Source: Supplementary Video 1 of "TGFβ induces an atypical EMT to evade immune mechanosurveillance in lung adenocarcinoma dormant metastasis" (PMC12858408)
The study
The authors examine how lung adenocarcinoma cells that can enter metastatic dormancy respond to the growth factor TGF-beta, looking at cell state, cytoskeleton and interactions with killer lymphocytes. H2087-LCC is a "latency competent cancer" population selected in mice from a human stage I, RAS-mutant lung adenocarcinoma line.

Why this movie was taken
It is part of the basic description of how these cells behave in culture during prolonged TGF-beta exposure. H2087-LCC cells with no gene knockdown mentioned were plated in six-well plates, treated with TGF-beta for 5 days, then filmed with TGF-beta still present. Single panel, greyscale transmitted-light view (exact contrast mode not stated), no fluorescent marker shown; 10x objective. One frame every 6 min, 360 frames, about 36 h. The clock (HH:MM, upper left) runs from 00:00 to 35:54 and counts from the start of filming, not from TGF-beta addition. Scale bar (lower right) 50 µm.

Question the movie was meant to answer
What do the shape and movement of a cell do over time under continued TGF-beta, and if anything changes, when?

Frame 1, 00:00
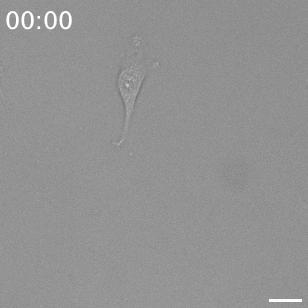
A single H2087-LCC lung adenocarcinoma cell, after five days of TGF-beta, sits apart from any neighbour in a strongly elongated, polarised form. It measures roughly 130 µm from its blunt end to the tip of a thin process, with the nucleus and granular cytoplasm gathered in the wide end. The process ends in a small bent fork, probably a point still held to the plastic by adhesions. This front-to-back asymmetry and lack of cell contacts fit a mesenchymal-like state.

In other carcinoma cells, TGF-beta receptors activate SMADs, which induce EMT transcription factors, weaken cell-cell junctions and rebuild the cytoskeleton; in A549 lung adenocarcinoma cells this runs through Smad3 and Snail to Rho and stress fibres (PMC10821601), and RAS signalling can contribute (PMC7910473). Actin polymerisation then pushes a lamella forward, integrin adhesions grip the substrate, and RhoA-driven myosin contraction pulls in the rear. TGF-beta can also slow proliferation, which matters for dormancy.

The blunt end is probably the front and the process a trailing tail, but one still frame cannot show direction or speed. Faint material 20-30 µm beyond the blunt end, with a second patch to its side, could be the ruffled rim of a very thin lamella or just debris. The movie will test whether this shape is stable under continued TGF-beta, or whether the balance of protrusion, adhesion and contraction shifts, changing the cell's form and movement.

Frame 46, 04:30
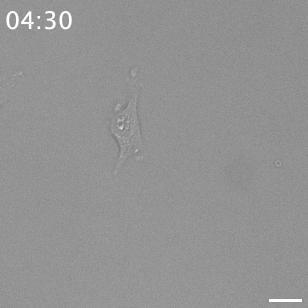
The cell does not hold its starting shape: it protrudes from both ends, reverses direction, and then loses its single long axis. In the first hour the blunt end repeatedly throws out thin, ruffling sheets and a side lobe, but pulls each one back, so it gains almost no ground. Meanwhile the thin process thickens and grows past its old tip, stretching the cell to roughly 200 µm by 02:12-03:00. The nucleus then moves into that process, fastest between 02:12 and 03:00 (about 40 µm), so the "tail" of my first note became the front. Probably Rac- and Arp2/3-driven actin assembly won at that end, while myosin contraction pulled the cell body after it.

The new front is short-lived. Between 03:12 and 03:36 it retracts by roughly 50-60 µm, and at 03:24 the rear is drawn in too, leaving a cell only about 110 µm long before the rear extends again. By 03:48 a ruffle or bleb cluster has formed on the flank. At 04:30 the body is broad and angular, with several short, competing protrusions, and the nucleus has stopped advancing. Net displacement is about 60 µm. The cell is motile under TGF-beta, but its polarity is unstable; whether this is ordinary reorientation or a lasting change is still open.

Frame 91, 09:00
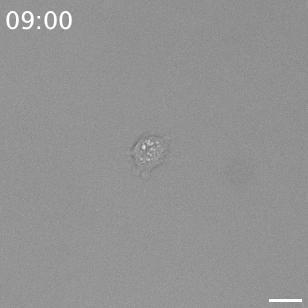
The cell gives up its elongated form in steps and becomes compact. By 05:12 it has pulled in both ends of its long axis, leaving one lateral process. That process then lengthens and the cell stretches along a new oblique axis, reaching about 150 µm around 05:48, and it is broad and angular at 06:48, so the first rounding was reversible. From about 07:30 the body stays compact but still casts out narrow processes, one nearly 30 µm long at 08:42, each gone within minutes. By 09:00 only a fringe of short protrusions remains around a body about 55 µm across, against roughly 150 µm long at 04:30.

It still drifts about 50 µm, toward the side where the lateral process had extended, but without the earlier rapid nuclear surge. Protrusion therefore continues, yet no front lasts. Probably cortical actomyosin tension, driven by RhoA and ROCK, now outweighs Rac-driven extension, or weaker adhesions let processes retract; the movie cannot separate these.

Mitotic rounding is unlikely: the cell remains broad, with fringing protrusions, and no division is seen. Fragmentation or collapse suggesting death is also absent. The compact state has held for about 1.5 h, too short to call lasting.

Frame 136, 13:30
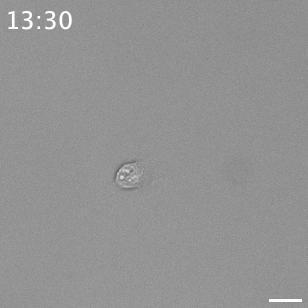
The cell's compact state at 09:00 proves reversible, but after several more extensions the cell contracts further and stays compact for longer. By 09:48 it has repolarised into a teardrop about 85 µm long. It pulls that process in by 10:00, casts a thinner one from the same pole at 10:12, and works a second side until about 10:48. It is nearly round at 11:00, sends out processes again at 11:12 and 11:30, and is round by 11:42. From 12:00 mainly a thin, one-sided fringe remains around a body about 35-45 µm across. Its sharper outline suggests a thicker, less spread cell.

The body still moves about 45-50 µm, mostly during 09:00-10:30 and after 12:00, with little net movement between. Initially it follows the tapered process, but later it moves away from the faint fringe, which is probably a trailing, retracting margin rather than a productive front.

High cortical myosin tension with weaker adhesion would explain compactness alongside continued crawling, although neither is measured here. The uneven fringe, persistent internal granules and lack of division or fragmentation argue against mitosis or death. Sustained compaction dates from roughly 11:12-12:00; its permanence remains untested.

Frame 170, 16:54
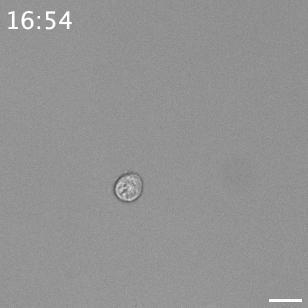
The cell makes one more broad attempt to spread, then rounds up almost completely and loses most of its remaining front-to-back asymmetry. At 13:42-13:54 a fan-shaped lamella opens on the side of the old fringe, with a thin fibre trailing from its edge, but it is drawn in by 14:06 and a smooth, sharply outlined body about 40-45 µm across remains. Smaller margins come back on the same general side at about 14:18, 15:12 and 16:12, and each goes within roughly 6-30 min, so the cell can still attempt protrusion without sustaining a front.

Migration slows with this loss of polarity: the cell shifts back and forth by under 10 µm until about 16:18, then moves roughly 10 µm, for a net displacement near 15 µm. Uniform cortical actomyosin tension, perhaps with fewer adhesions, would explain both the round shape and the weak crawling.

Roundness alone makes mitosis harder to dismiss than before, but nearly three hours without division, recurring margins and persistent granular cytoplasm favour interphase rounding. The intact outline and steady size argue against overt death. Compaction has now lasted about five hours.

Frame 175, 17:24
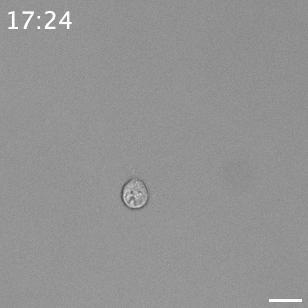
The cell stays compact but briefly breaks its symmetry, which shows that rounding has not shut down its protrusive machinery. It is still smooth and round at 17:00. By 17:06 it pushes out a thin, low-contrast margin on one flank, which broadens at 17:12 while the opposite edge stays sharp. By 17:18 that margin has largely withdrawn and a fainter one appears on an adjacent side. At 17:24 the cell is a slightly oval, sharp-edged body about 40 by 47 µm.

The body moves about 13 µm, partly toward the first margin. The second lies off this path, so it could be a failed new front or a trailing edge.

Probably Rac-driven actin assembly starts a lamella, but weak adhesion or cortical myosin tension collapses it within 12-18 min. Neither is measured here. This renewed protrusion and crawling, without division, further favours a living interphase cell over mitosis or death. Compaction has lasted about 5.5 h, as a dynamic state rather than a static one.

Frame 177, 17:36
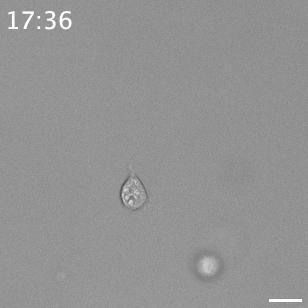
The cell breaks its round symmetry again, this time along one axis, and draws out into a teardrop. A barely visible process beyond its slightly pointed pole at 17:24 is clearer at 17:30, with its tip about 15-20 µm ahead of a still oval body. By 17:36 the body has tapered into the base of this process, reaching about 54 µm long, or nearly 70 µm including the process.

The tip barely moves between 17:30 and 17:36, so it is probably adhered to the plastic while tension or cytoplasmic flow shapes the body toward it. A retraction fibre is less likely, because the body hardly shifts (about 3 µm). A faint margin also lies at the blunt end, so which end will lead is open.

The cell therefore still polarises after 5.5 h of compaction; whether it will respread is unknown. The out-of-focus sphere about 150 µm away appears within one frame, so it is probably a floating cell or debris, not a daughter.

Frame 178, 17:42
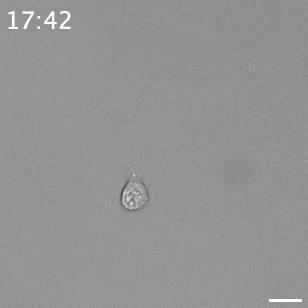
The cell takes back its new process instead of following it, so this attempt to polarise also fails to become a lasting front. The process tip withdraws by about 10-12 µm in one frame, leaving a short neck with a small bright knob. The blunt end and body barely move, and total length falls from nearly 70 to about 55 µm. The adhesion I proposed at the tip was therefore short-lived or weak at most: tension drew the tip back to the body rather than the body to the tip.

Probably cortical and process actomyosin contraction exceeded the grip at the tip, and the knob is membrane and cytoplasm gathering as it shortens. Loss of actin assembly there would look similar. The neck still has faint, slightly flared edges, so some thin protrusion may persist and polarity is not fully lost.

The granular cytoplasm stays within a smooth, intact outline, with no sign of division or death. The floating sphere has gone, confirming it was unattached and unrelated to this cell.

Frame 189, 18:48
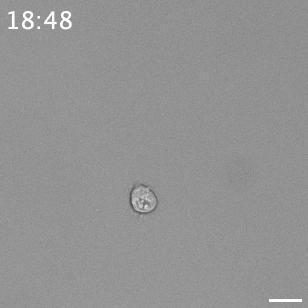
The cell repeatedly tries to protrude from the same pole and each time pulls back, so it keeps some memory of an axis without turning it into a lasting front. The knobbed neck is almost gone by 17:54, leaving an oval body. At 18:06 a broader, thin margin reaches about 15 µm from that pole, then withdraws within 6 min. The pole tapers again at 18:24, rounds by 18:36, and carries only a slight irregular fringe at 18:48, with the body about 41 by 45 µm.

Probably local Rac-driven actin assembly restarts where adhesion or cortical remnants persist, and contraction or poor grip ends each attempt. A pressure-driven bleb is possible, but the flat, low-contrast margin at 18:06 looks more like a lamella.

The body drifts about 15 µm sideways and away from this pole, much of it after 18:36, so the active pole does not lead and may even trail. Compaction has now lasted roughly 7 h, still without division or fragmentation.

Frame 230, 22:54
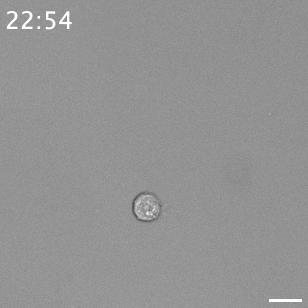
The cell keeps testing the same pole for about three more hours before its outline turns uniform. A process reaching about 15-20 µm extends there at 18:54-19:00 and is nearly gone by 19:06; a broad margin follows at 19:24, and fainter margins or tapers at 19:42, 21:06-21:12 and 21:42. Each lasts one or a few frames. Probably local actin assembly restarts on a persisting cortical or adhesive cue, and actomyosin tension or poor grip ends each attempt. After 21:42 no comparable process forms, and the body, about 40 by 50 µm at 21:30, is nearly circular by 22:12 and stays about 43-45 µm across.

The protrusions still have some pull: the body moves about 10 µm toward the active pole by 19:06, as the first process shortens, but gives most of it back by 19:12. Over the whole interval it drifts slowly the other way, about 13 µm, while marks on the plastic stay put, so stage drift is not the cause. Weak, unpolarised crawling fits, though passive shifting is possible.

Its bright granules keep rearranging, through intracellular movement or rotation of the whole cell. About 11 h of compaction without division makes normal mitosis very unlikely; the intact outline and stable size still argue against overt death.

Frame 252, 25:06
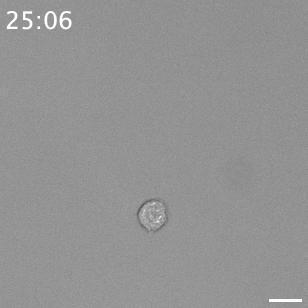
The cell stays compact but is not mechanically uniform: its rounded cortex repeatedly yields at small sites that change from frame to frame. The edge shows a slight corner at 23:36, becomes mildly oval at 24:00-24:24, then angular at 24:42. At 25:00 an irregular bump stands at one pole, and by 25:06 it has gone and the opposite pole comes to a short point. The point extends only a few micrometres, making the body about 45 by 50 µm, so it is far smaller than the process at 17:36.

The body drifts steadily, about 15 µm in 2.2 h, and the point lies roughly on its advancing side. It could be a weak new protrusion gripping the plastic, or a small bleb or local adhesion holding the edge as the cortex contracts around it. Because the drift began before the point appeared, and the preceding bump lay on the trailing side, neither looks like a steering front. Low-level, poorly polarised crawling is likely, with passive shifting still possible.

The granules continue to rearrange within an intact outline. After about 13 h of compaction, there is still no division, overt death or respreading.

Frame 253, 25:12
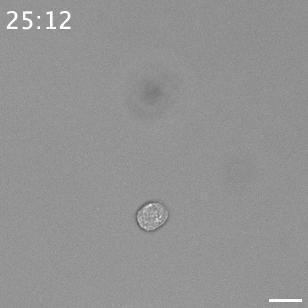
The cell loses its small point within 6 min and its cortex relaxes into a smooth oval, about 50 by 44 µm, with the long axis now running obliquely to the point's former direction. The side that looked flattened at 25:06 has also filled out. The point was therefore a short-lived irregularity, not the start of a new front, which weakens my suggestion that it was a protrusion gripping the plastic. A small bleb drawn back in, or a local adhesion letting go, fits better, with cortical actomyosin tension probably smoothing the outline afterwards.

The body's centre shifts by only 1-2 µm, too little to call migration. The mild elongation could be an early step in cell division, but there is no furrow, and similar ovals have come and gone before. The blurred shadow about 190 µm away appears within one frame, so it is probably floating material and not a neighbour or daughter.

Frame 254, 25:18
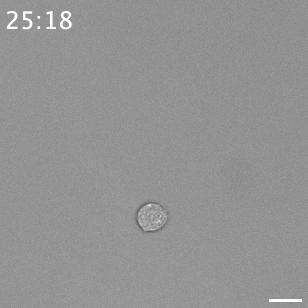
The cell gives up its oval shape within 6 min and returns to a nearly circular outline about 46 µm across, but its edge now yields at one small site. A short corner, only a few micrometres long, appears near one end of the former long axis. The elongation at 25:12 was therefore another brief fluctuation. The return to a circle, with no furrow, weakens the possibility that it was an early step in division.

Probably cortical actomyosin tension rounds the body again while a local adhesion holds that spot, or a small bleb pushes it out. One frame cannot separate these, and no lamella accompanies the corner. The centre shifts by only about 1 µm, so the cell is not measurably migrating. The granular cytoplasm stays inside an intact outline, without overt death. The distant shadow has gone, which supports unattached, out-of-focus material unrelated to this cell.

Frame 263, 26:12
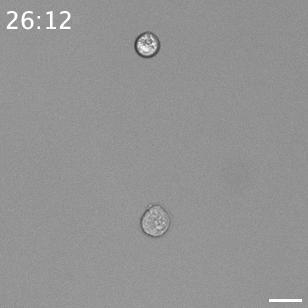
The cell keeps its compact form while one pole becomes weakly active. The corner seen at 25:18 is gone by 25:24, so it was as brief as the others. From about 25:54 a small, irregular bump appears at a different pole and is still there at 26:12, on a body about 44 by 49 µm that narrowed to roughly 40 µm around 26:00. It is probably a small bleb or ruffle where membrane-cortex attachment or tension is locally weaker, or a residual adhesion; no lamella spreads from it.

The cell shifts about 8 µm, mostly before 25:40 and away from the pole that later forms the bump, so the bump does not drive this movement.

A second, rounded cell, about 37 µm across, appears in focus some 265 µm away between 26:00 and 26:12. It probably floated in and settled: its sudden arrival, the distance and the original cell's unchanged size rule out a daughter. Whether it is alive or attached is unclear.

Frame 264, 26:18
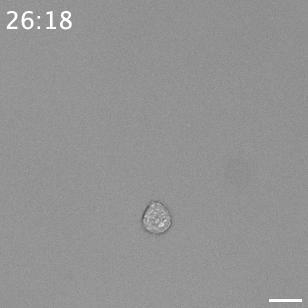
The cell turns its weakly active pole into a short taper, so a slight front-to-back asymmetry returns within the compact state. The body narrows toward the side that carried the bump at 26:12 and lengthens by about 2 µm to roughly 50-52 µm, with its width steady near 44 µm. The cell does not measurably travel toward the taper: relative to fixed marks on the plastic its centre moves by under 2 µm, and most of the apparent step is the whole field shifting between frames.

Probably a little actin-driven protrusion or a bleb pushes this pole out while the rest of the cell stays where it is. No flat lamella is visible, so one 6-min shape change establishes neither crawling nor renewed polarity. The granules rearrange inside an intact outline, without a furrow.

The second cell has disappeared, so my suggestion that it had settled was wrong: it was at most loosely resting on the plastic and was carried away. The original cell's continued presence suggests it retains some adhesion despite its rounding.

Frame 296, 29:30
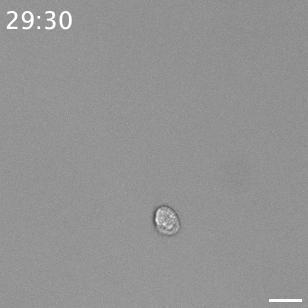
The cell remains compact for about 17.5 h in all, and its taper at 26:18 again fails to become a front. The pole pulls in by 26:48, and the body then drifts roughly 15 µm by 29:30, mostly across the taper's direction. This weakens my suggestion of returning polarity.

At 27:24 the cell briefly lengthens to about 54 µm with small irregularities at both poles, then smooths and is nearly round by 28:24. Probably small blebs or ruffles form and cortical actomyosin tension flattens them. A drift of about 5 µm/h without a lamella fits weak, poorly polarised crawling, though passive shifting remains possible.

By 29:30 the cell is a narrower oblique oval, about 38 by 48 µm, with a footprint perhaps 15-20% smaller than at 26:18. It may be contracting into a thicker shape, or losing volume; focus could contribute. The outline is intact, with no furrow or fragmentation, so neither division nor overt death is evident, but whether the narrowing lasts needs checking.

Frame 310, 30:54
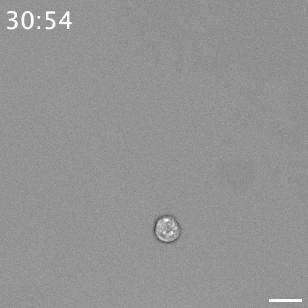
The cell first undoes the narrow oval of 29:30 and then abruptly tightens, without ever respreading. It is about 39 by 44 µm at 29:54, oval again at 30:12-30:24, and almost circular at 30:42, when its footprint has recovered to near its size before the narrowing. The narrowing was therefore largely a shape fluctuation, probably smoothed by cortical actomyosin tension.

Between 30:42 and 30:54 the footprint then drops by roughly 15%, to about 40-42 µm across, with a darker edge and brighter granules. A fast cortical contraction that makes the cell rounder and thicker fits a change over two frames; slower volume loss fits less well. Marks on the plastic look equally sharp, so a large focus shift is unlikely.

The body moves about 13 µm in 1.4 h, mainly in two steps, before 30:00 and after 30:24, with a pause between. No lamella leads it, so weak adhesions giving way, or low-level crawling, could explain the steps, as could passive shifting.

After about 19 h of compaction, the granules still rearrange within an intact outline, without a furrow, blebbing breakup or fragmentation; continued shrinkage would make declining viability a stronger possibility.

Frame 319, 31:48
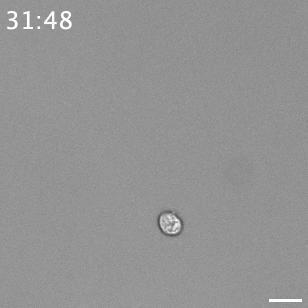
The cell keeps shrinking its footprint and ends as a narrow oblique oval, roughly 35 by 41 µm, against 41 by 43 µm at 30:54. It stays nearly circular while narrowing to about 37-40 µm by 31:24, then becomes asymmetric at 31:36, when one flank flattens beneath a thin, low-contrast crescent. By 31:48 this crescent is mostly gone, leaving a slight irregularity. It was probably a shallow bleb or membrane fold lifting from the cortex, smoothed again by actomyosin tension.

From about 31:12 faint flecks begin to come and go just outside the cell, on different sides. They cluster around it rather than across the field, so fine protrusions or shed membrane are likelier than drifting debris.

The body moves about 10 µm, most of it between 31:24 and 31:36 and roughly toward that flank. A sudden adhesion release or a weak bleb-led step could explain this, as could passive shifting; no lamella spreads.

Because the narrowing at 29:30 has returned and deepened, sustained contraction or volume loss looks more likely than shape fluctuation alone. After about 20 h of compaction, declining viability is possible, but the intact outline and rearranging granules show no overt death, and no furrow suggests division.

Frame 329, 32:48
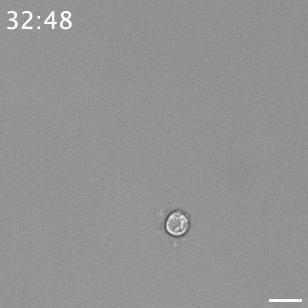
The cell rounds up again and its shrinkage pauses: the narrow oval of 31:48 is nearly circular by 32:06 and remains about 37-41 µm across at 32:48. This weakens my reading that the narrowing was deepening, although the earlier footprint is not recovered.

The cytoplasm changes more than the outline. From about 32:18, a smoother, off-centre zone becomes clearer, bordered by bright material and a bright rim. This is probably the nucleus or a large vacuole with organelles pushed aside, though cell rotation or a focus shift could look similar.

The fine material around the cell becomes more frequent. A tiny bump marks the edge at 32:06, a cluster lies off one flank at 32:12, and by 32:48 several specks lie within about 10 µm on different sides, most of them in new places from one frame to the next. That turnover fits tips of brief, fine protrusions better than fixed retraction fibres; shed membrane fragments remain possible, and no connecting strands are resolved. Shedding would make declining viability more likely, but the body is intact.

The cell drifts about 10 µm, without a lamella or furrow, so weak crawling or passive shifting both remain possible after 21 h of compaction.

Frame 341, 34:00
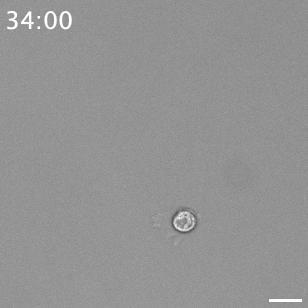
The cell stays compact, but its cortex yields on one flank and the body shifts that way. A shallow crescent bulges there from about 33:12 to 33:36, becomes a taper at 33:48 (about 42 by 36 µm), and by 34:00 the cell is round again, about 36-37 µm across. It moves roughly 10-12 µm, about half of this in the last 12 min, as the taper is absorbed. A bleb-like bulge followed by rear contraction or adhesion release could explain this step; passive shifting remains possible.

Faint material keeps appearing and vanishing around the body, and it changes sides within 6-12 min: off one flank at 33:12, below another at 33:18, at a third place by 33:36. By 34:00 it forms a patch 20-30 µm away on the trailing side and a short streak pointing toward the cell. Retraction fibres would stay put, so this turnover favours brief ruffles or fine protrusions on very thin, unresolved membrane. Shed membrane is still possible, because no connection is resolved.

The smooth internal zone persists, so it is probably a real structure. After about 22 h of compaction, the outline is intact, without division or overt death.

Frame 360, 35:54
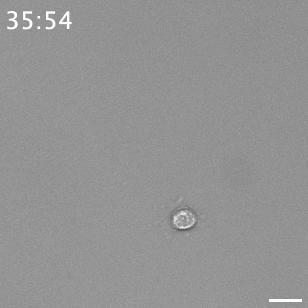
The cell ends the movie still compact but not quiescent: it wanders by about 10 µm between 34:24 and 35:06 and returns close to its 34:00 position, while fine structures keep rearranging around it. Faint streaks come and go on more than one side; they lie on the opposite flank at 34:48, make a broken arc 10-25 µm from the body at 35:00, shift along the margin by 35:18 and 35:36, and shrink to one streak by 35:54. This supports short-lived ruffles at the rim of an unresolved thin lamella. My earlier "no lamella" may therefore mean only none visible. Probably Rac-driven actin still works there, without enough traction or polarity to carry the body away.

The footprint levels off at about 34 by 38 µm, without division or fragmentation, which weakens the case for declining viability. The smooth internal zone has become indistinct.

Overall, this cell changes from elongated and motile to persistently compact at about 11-12 h. One cell without an untreated control cannot show that TGF-beta causes this.

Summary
Cell shape depends on a balance between actin-driven protrusion, integrin grip on the plastic, and actomyosin contraction. In A549 lung adenocarcinoma cells, TGF-beta shifts this balance through Smad3, Snail and Rho (PMC10821601). In melanoma cells it does so in the other direction of shape, promoting rounding and high contractility through SMAD2 (PMC4651903). None of these is measured here.

After five days of TGF-beta, this H2087-LCC cell starts elongated and mesenchymal-like, about 130 µm long. It protrudes from both ends, stretches to about 200 µm by 02:12-03:00, and sends its nucleus into the former tail. It then compacts in steps: a sharp shortening at 03:24, a brief rounding at 05:12, a longer one from 07:30, re-extensions at about 05:48 and 09:48-11:30, and sustained compaction from about 11:12-12:00. After a last broad fan at 13:42-13:54 it is nearly round. Short protrusions continue until about 21:42, many from one pole, but each withdraws within minutes. Contraction probably outweighs grip, or adhesions weaken. Net displacement slows from about 125 µm in the first 12 h to about 100 µm in the remaining 24 h. The footprint peaks near 25-27 h, falls mainly between 29 and 31 h, and ends near 34 by 38 µm, without division or overt death.

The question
Under continued TGF-beta, this cell changes from elongated and motile to compact, weakly polarised and slow. The change becomes sustained at about 11-12 h of filming, after reversible roundings from 05:12, and lasts about 24 h to the end. The elongated frame at 00:00 and the compact ones at 17:24, 25:06, 29:30 and 35:54 show the two states; the intermediate frames between 05:12 and 12:00 date the switch. The movie answers clearly for this cell's shape and timing, but only partly for movement: marks on the plastic stay within about 2 µm, so the slow drift is not stage drift, but it may be passive. The paper's companion killing movie shows a round and an elongated TGF-beta-treated cell side by side, so the round form is not unique to this cell; that round cell excludes propidium iodide for 5 h despite NK contact, while the elongated one collapses into blebs and takes it up. This movie cannot show the cause or how common the change is, with one cell and no untreated control.

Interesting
1. The cell rounds and respreads before staying compact, and later protrusions fail within minutes. This could mean a threshold between protrusive and contractile states. The pattern is clear; the mechanism is a guess. Image F-actin, paxillin and a RhoA sensor in many cells, and inhibit ROCK or myosin after rounding to see whether they respread.

2. The rounded cell's footprint falls by about 40% between 25:06 and 35:54, with an abrupt step at 30:42-30:54. Part of this reverses a slow flattening between about 21 and 27 h. It could be thickening, losing volume or becoming less viable. The shrinkage is fairly certain and its meaning is not; marks on the plastic keep their sharpness, so focus is unlikely to explain it. Measure volume in 3D with a viability and caspase dye, then wash out TGF-beta to test recovery.

3. The rounded cell makes net progress to one side without a lasting visible front, about 80 µm after 17:24, and from about 31 h fine structures flicker around it, moving from side to side between frames. This could be slow bleb-led crawling, crawling on an unresolved thin lamella, or passive movement in the medium. Confidence in the displacement is good, in its cause low. Image membrane and adhesions at higher magnification, with loose beads as a control for flow.

